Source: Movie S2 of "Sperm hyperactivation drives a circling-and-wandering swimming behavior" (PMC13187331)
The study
The authors film thawed bull sperm in shallow microfluidic chambers, in a simple buffer or a mucus-like fluid, and measure how they swim. Caffeine is used to induce hyperactivation, a change to a highly asymmetric flagellar beat.

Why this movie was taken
It is part of the basic description of hyperactivated swimming away from added obstacles. Two round chambers are side by side, both with 6.0 mM caffeine. Left: TALP, a standard Newtonian buffer. Right: TALP plus 1% polyacrylamide (PAM), a viscoelastic, shear-thinning fluid. Phase contrast, 10× objective, 38 °C; there is no fluorescent marker. Coloured tracks are overlaid on the cells, already present in the first frame; colour probably encodes time, but the legend does not say so. A label marks one sperm "Immotile". The authors say the small round dots probably come from egg yolk extender. Chamber radius 600 µm, height 30 µm. Sperm were generally recorded at 15 frames per second, but this movie's frame interval and playback speed are not given.

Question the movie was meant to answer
How do caffeine-treated sperm move in each of the two fluids, and what shape are their paths?

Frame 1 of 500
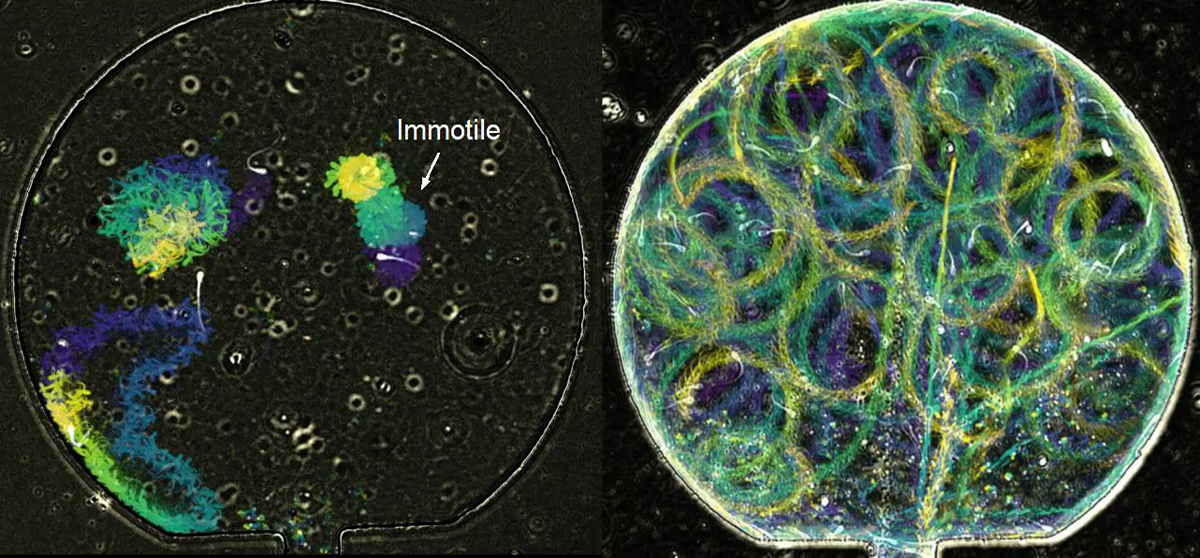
Each bull sperm is a compact head carrying DNA, driven by a flagellum in which dynein motors slide microtubules to make bending waves. At this scale inertia is negligible, so the beat's shape and the fluid's resistance set the path. Caffeine inhibits phosphodiesterase, raising cAMP, and is thought also to raise flagellar calcium; from other work, this makes the beat deep and lopsided. In the oviduct, hyperactivation helps sperm leave the epithelium and cross mucus. The experiment asks how the same drug plays out in a watery and a mucus-like fluid.

One frame cannot show beating, but the preloaded tracks summarise the movement. In TALP, the few sperm leave compact, tangled patches, or a jagged wandering path that reaches the wall and follows it, suggesting large head swings with little persistent direction. The "Immotile" label lies beside a patch of successive fans, so that cell was apparently turning or being carried without swimming forward. In PAM, many sperm, some with curved tails, lie among broad loops roughly 250 µm across, as if a steady turning bias persists. In other work, viscoelastic fluid stops bull sperm rolling, so an asymmetric beat bends the path into a circle (PMC8387022); that probably applies here. One straight track ends beside a round particle; drift or a symmetric swimmer could make it. The PAM chamber holds far more sperm, so track density alone says nothing about the fluid.

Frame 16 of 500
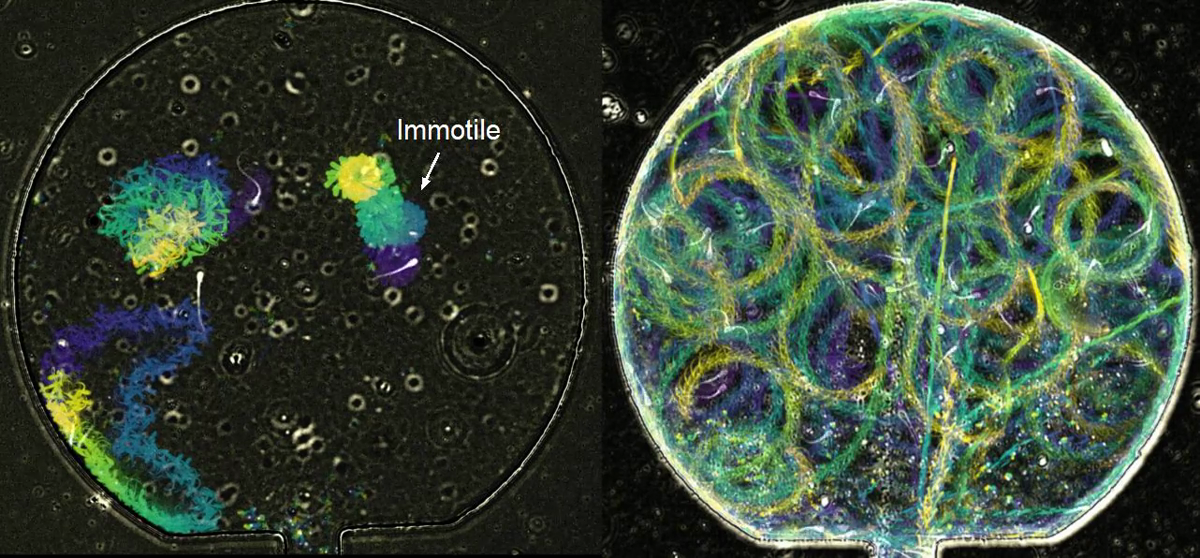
In TALP, hyperactivated beating is mostly spent on turning. The cell below the "Immotile" label swings its head counterclockwise by about 0.6 of a turn while staying near the same spot. A straight-tailed sperm elsewhere in the chamber keeps its orientation, so flow is unlikely to be spinning the first cell. My earlier suggestion that it might simply be carried now looks weak, and the label's target is unclear. A second active sperm repeatedly reorients with a hooked flagellum, gaining about a third of a body length. A third curls and straightens against the chamber wall without progress. It lies on the latest-coloured stretch of the wandering track, whereas the first two sit at the dark ends of theirs; if colour is time, that track must return to the wall here.

In PAM, many sperm gain ground head-first. One near the upper part of the chamber and another toward the lower edge each advance roughly a body length or less, while their tails keep bending. Their flagella are therefore still active; the polymer probably limits turning on the spot more than propulsion.

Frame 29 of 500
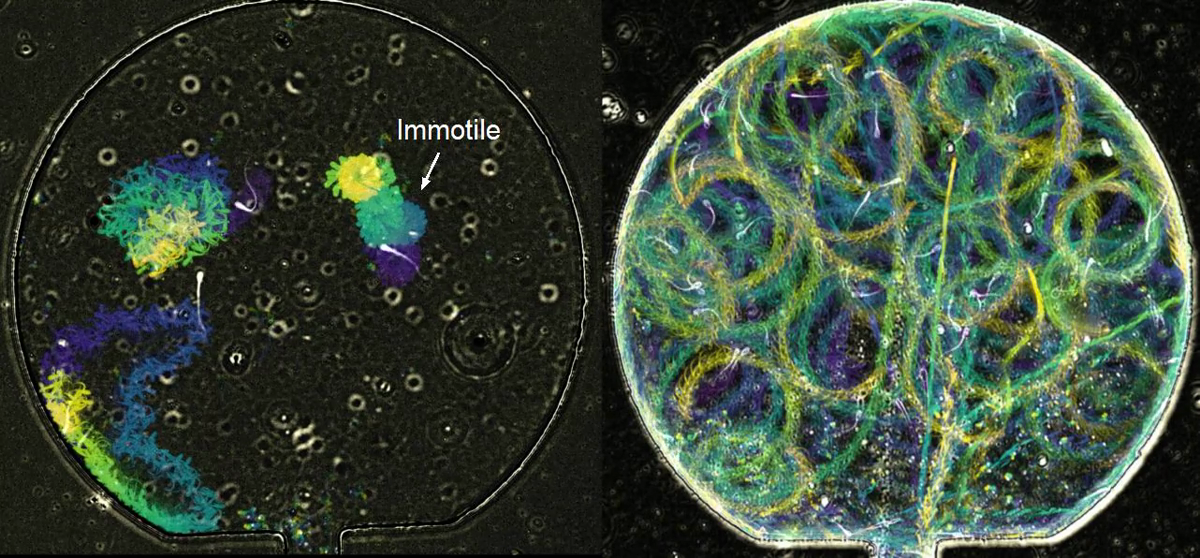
The TALP sperm keep spending their beat on turning, though their flagella do different things. The cell below the "Immotile" label pivots counterclockwise by about a third of a turn, its head swinging steadily from one side to the other while the cell stays near the same spot. Repeated pivoting of this kind would build the fans in its track. The second cell switches between an almost straight tail and a deep hook and gains about a third of a body length; its hooks form on either side, so successive turns probably cancel. The cell at the wall curls and straightens in the same way, creeping a similar distance along the boundary. The beat is too coarsely sampled here to give a frequency. The straight-tailed sperm remains still.

In PAM, one sperm near the top advances roughly a body length while its tail flexes to both sides and its heading curves gently. Its turning bias is therefore weaker relative to forward thrust, giving an arc instead of a pivot. Polymer resistance to sideways motion is a probable cause. Motility varies, though: a straight-tailed PAM sperm nearby barely moves.

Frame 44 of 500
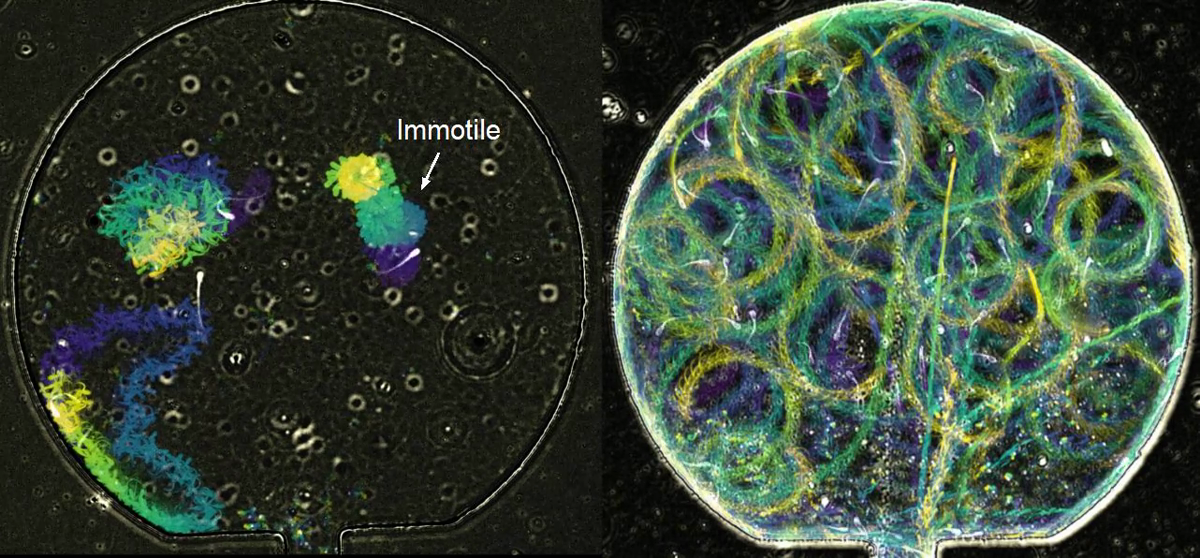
In TALP, the pivoting sperm keeps a fixed handedness. The cell below the "Immotile" label turns counterclockwise again, by about two-thirds of a turn, while staying inside the earliest part of its track. If it rolled over, its dominant bend should flip sides and reverse the turn, so the same flagellar face probably stays up. The second active cell hooks and straightens its tail but moves about half a body length toward its main tangled patch, so small gains survive the turning. The cell at the wall creeps along it by a little less.

In PAM, two upper-chamber sperm pass each other in opposite directions. Each advances about a body length or slightly more while its tail bends and its overall heading changes far less than the TALP pivot. Their opposed courses argue against shared flow and for self-propulsion. Near the upper-left edge, two sperm swim as a pair, heads together and tails trailing, and advance most of a body length; their joined heads suggest adhesion, though crowding is possible. A straight-tailed neighbour hardly moves, so the polymer does not give every cell the same progress. No loop closes here; the broad circles must build up over longer runs.

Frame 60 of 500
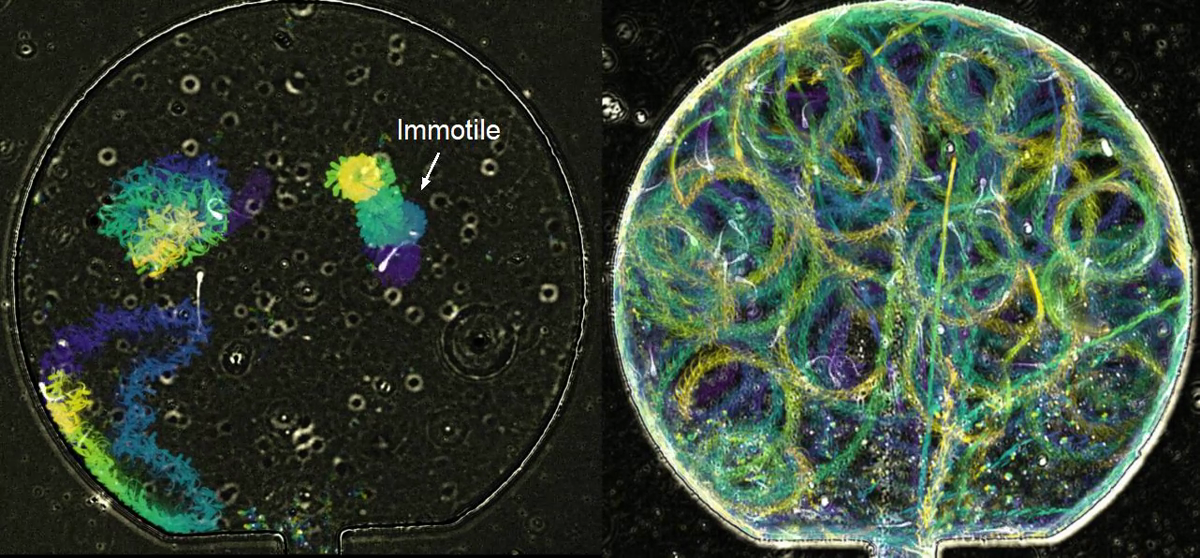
In TALP, the pivoting sperm still converts its beat into rotation: its head swings counterclockwise by about another half turn inside the earliest part of its track. The handedness persists, so this cell probably still has not rolled over. The second active cell alternates between a nearly straight tail and a tight curl, advancing only about a third of a body length. The third creeps more than half a body length along the chamber wall while flicking against it, and now reaches the dark start of the wandering track, which again fits colour as time. So the wall guides it without stopping its deep bending.

In PAM, the same drug leaves enough thrust for a curved run. An upper-chamber sperm advances almost a body length while its heading turns counterclockwise by only about 40–55°. If that ratio held, it would close a circle roughly 200–250 µm across, close to the preloaded loops, so a steady turning bias could build them. The joined pair also keeps advancing, by most of a body length. Two straight-tailed neighbours creep only about a quarter of a body length in different directions, so shared flow is unlikely and their beating is probably weak.

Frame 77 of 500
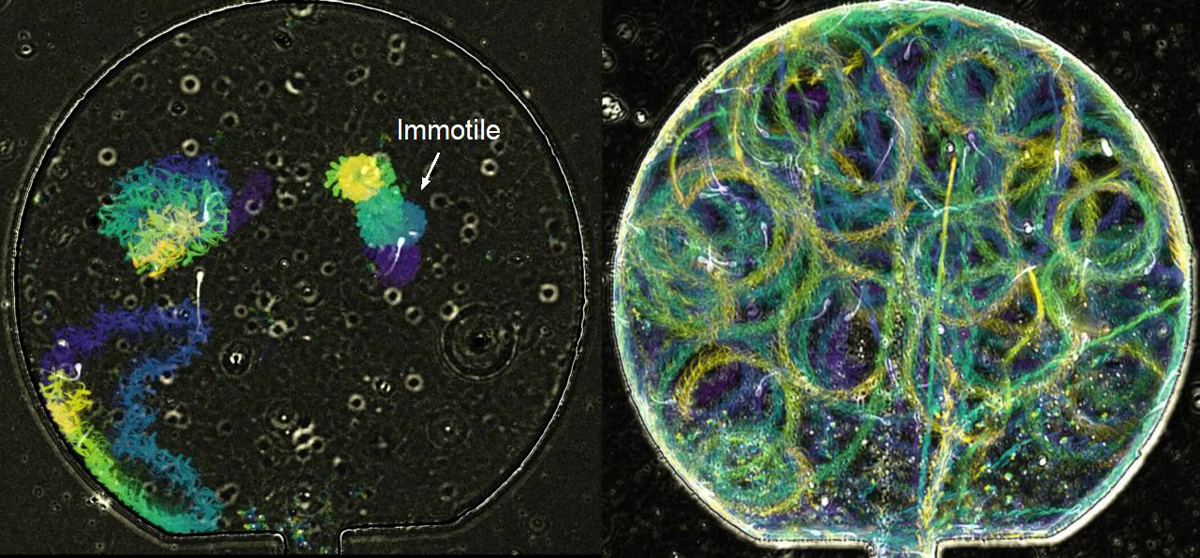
In TALP, a hyperactivated sperm comes away from the chamber wall, so its beat can still produce displacement. The cell that was flicking against the wall moves inward by about a body length, curling and straightening its tail, along the dark start of the wandering track. This strengthens colour as time and implies that the track leaves the wall, crosses the interior and later returns. Strong reorientation probably turns the head off the wall, but one departure cannot prove that. The pivoting sperm makes about another half turn counterclockwise, and the hooking cell creeps on by about half a body length; its small gains have all pointed the same way, into its patch, and so have added up.

In PAM, thrust stays aligned with the cell for longer. Several sperm each advance about a body length or slightly more; two near the chamber's middle approach each other, so flow cannot explain both. Their headings bend only gently while the tails undulate, consistent with loop building. Two slower neighbours move about half a body length or less, so propulsion still varies among cells.

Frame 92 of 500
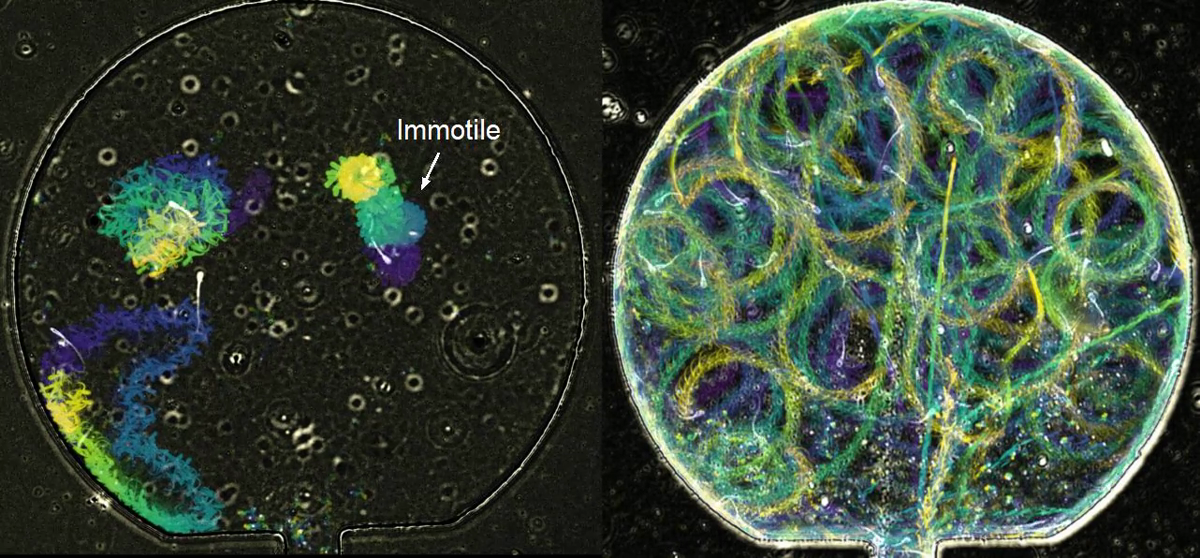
In PAM, sperm that meet head-to-head can stay joined, while others pass. Inside the left-hand loop, the pair keeps its heads at one spot with tails trailing and moves on into the chamber; a third sperm comes up against the heads and then swims off, so contact is not always lasting. In other work, bull sperm in viscoelastic fluid swim in aligned but unattached groups (PMC5466690); here the heads look attached, which is different. Elsewhere, two sperm left of the chamber's middle separate in opposite directions, one advancing about a body length and the other slightly more, with tails flexing but little change of heading.

In TALP, the beat still produces mostly reorientation. The pivoting sperm turns counterclockwise by about two-thirds of a turn, again with no sign of reversed handedness, but its tail bends more deeply for a moment and its pivot site begins to leave the first fan. The hooking cell shifts by more than half a body length into its main tangled patch, so uneven small steps add up to displacement. The cell that left the wall curls and straightens repeatedly and gains about half a body length.

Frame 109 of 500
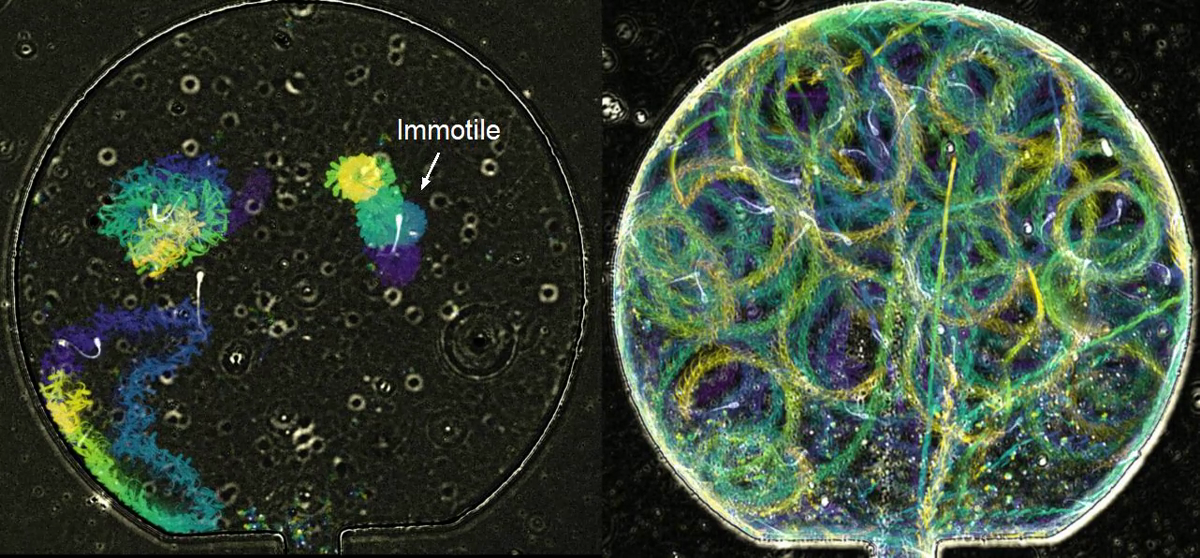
In PAM, the hyperactivated bend survives, yet it drives forward motion. One upper-chamber sperm throws its tail into a hook almost as deep as those in TALP, but still gains most of a body length instead of spinning. So the polymer probably does not abolish deep bending; it changes how much of it becomes turning. Elastic resistance limiting head swing is one guess.

Several PAM sperm also converge where loops overlap, left of the chamber's middle. One heads away from its neighbours by about a body length, while another arcs counterclockwise into the junction. The joined pair advances by most of a body length toward the same place, tails still trailing together, at a little over half the speed of typical single cells.

In TALP, the pivoting cell turns counterclockwise by a bit more than a third of a turn, but it also relocates: its turning centre has left the first fan and lies over the next, most of a body length away. Its thrust is therefore not wholly lost, and successive fans are built by steps between sites. The cell that left the wall points its head in very different directions yet moves about half a body length along its track.

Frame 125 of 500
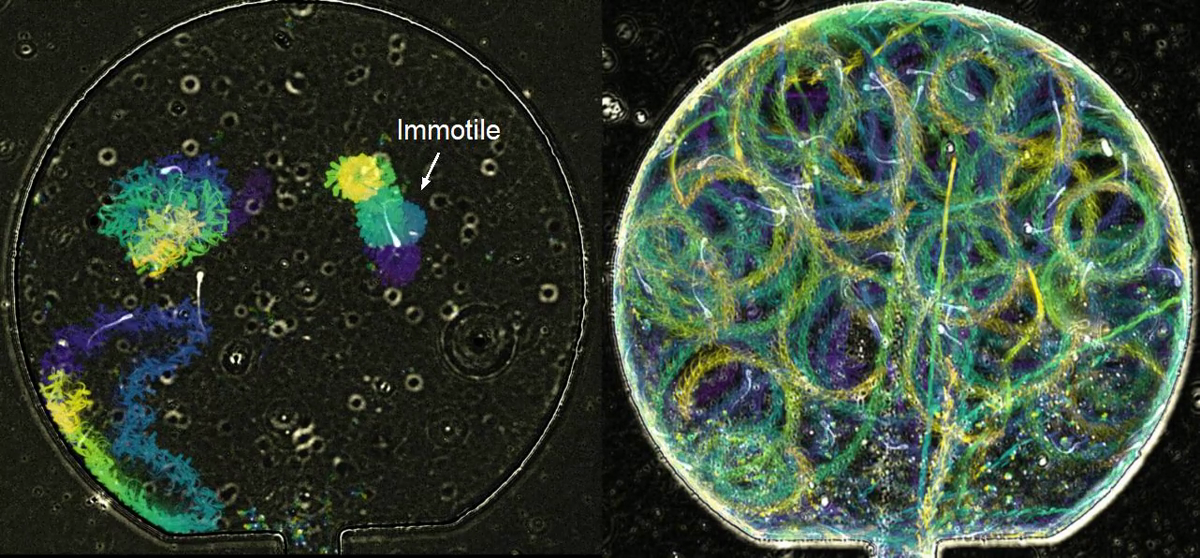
The TALP sperm are not trapped by hyperactivation; their thrust is redirected with almost every deep bend. The hooking cell moves about a body length toward the darker upper edge of its patch, and the cell that left the wall gains a similar distance inward along its dark early track. Both throw deep curls to either side, with near-straight tails between, so the turns largely cancel and a net course survives. The pivoting cell instead bends mainly to one side and turns counterclockwise fairly steadily, by slightly more than half a turn, now at its new site. The same drug and fluid therefore give cell-to-cell differences in how thrust is split. Coarse sampling cannot say whether the two-sided curls are a two-sided beat or one bend carried around by rolling.

In PAM, a sperm left of the chamber's middle covers roughly one and a half body lengths with a flexing tail and only slight turning, about as far but much straighter. Others meet and cross near the middle without clear alignment, and the joined cells inch forward together. A straight-tailed cell at upper right stays put, again arguing against bulk flow.

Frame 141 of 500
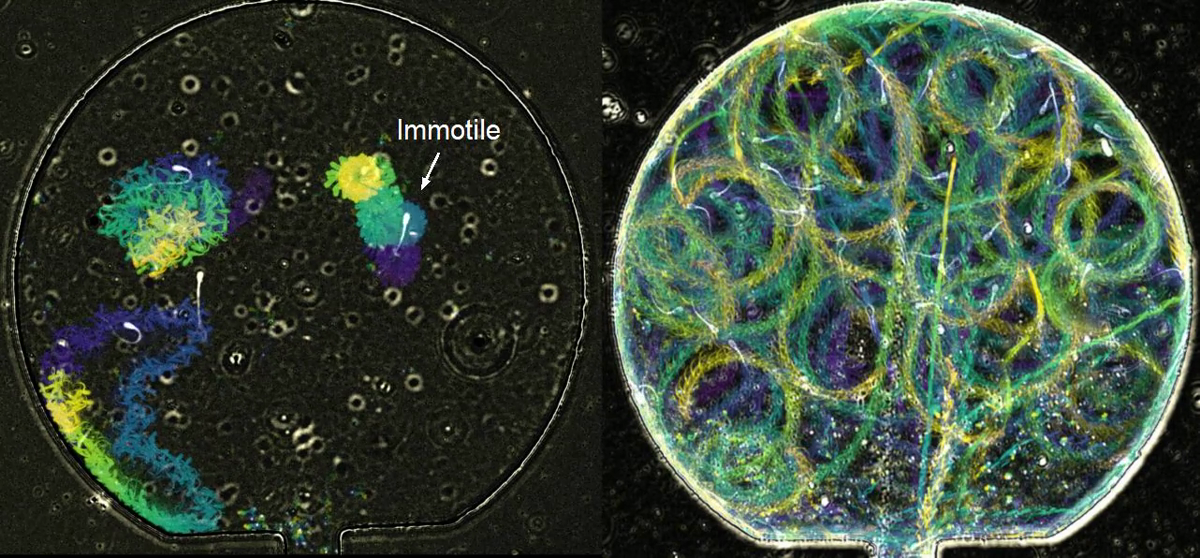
In PAM, sperm thrust carries them past obstacles and each other. Near the right of the chamber's middle, a sperm swims past a bright particle and continues about a body length away while the particle stays put. This suggests neither lasting attachment nor bulk flow, and perhaps that local stirring is weak in the resistant polymer. At upper right, an active cell crosses a nearly stationary straight-tailed sperm; neither visibly reorients, so they probably pass at different depths in the 30 µm chamber. Another sperm gains about a body length on an almost straight heading, and one in the upper chamber bends counterclockwise along a preloaded loop, consistent with a weak but persistent turning bias.

In TALP, the pivoting cell turns counterclockwise by about 0.4 of a turn with its handedness unchanged. The cell that left the wall opens and re-forms its curl repeatedly, so its head swings widely, yet its average position moves more than half a body length further inward, close to the pace of the last interval. Large head swings thus hide a fairly steady net course. The hooking cell gains little.

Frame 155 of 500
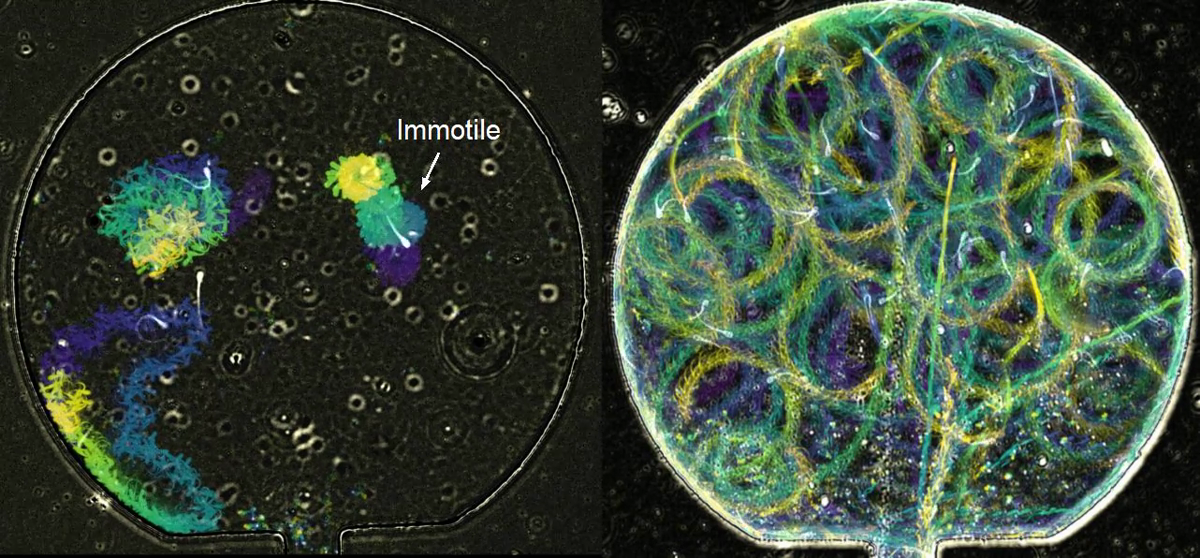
In PAM, many hyperactivated sperm swim on through each other's paths, but not all contacts are brief. At upper right, two cells meet nearly head-on and lie side by side, then separate rather than travelling together, so passing within the chamber's depth is enough to explain it. Left of the middle, by contrast, the joined cells still hold their heads at one spot and creep forward. Inside a small loop near the middle, two others approach and overlap at the end; whether they touch is unclear. A third rounds the right side of that loop counterclockwise, direct evidence that this turning bias builds the circles. Another swims below the stationary bright particle, gaining roughly one and a half body lengths.

In TALP, the pivoting sperm turns counterclockwise by somewhat more than half a turn, head sweeping from up, through left, to down, with little net shift. The cell that left the wall ends with its tail wrapped nearly into a ring, an extreme bend, yet it and the hooking cell each move by less than a body length.

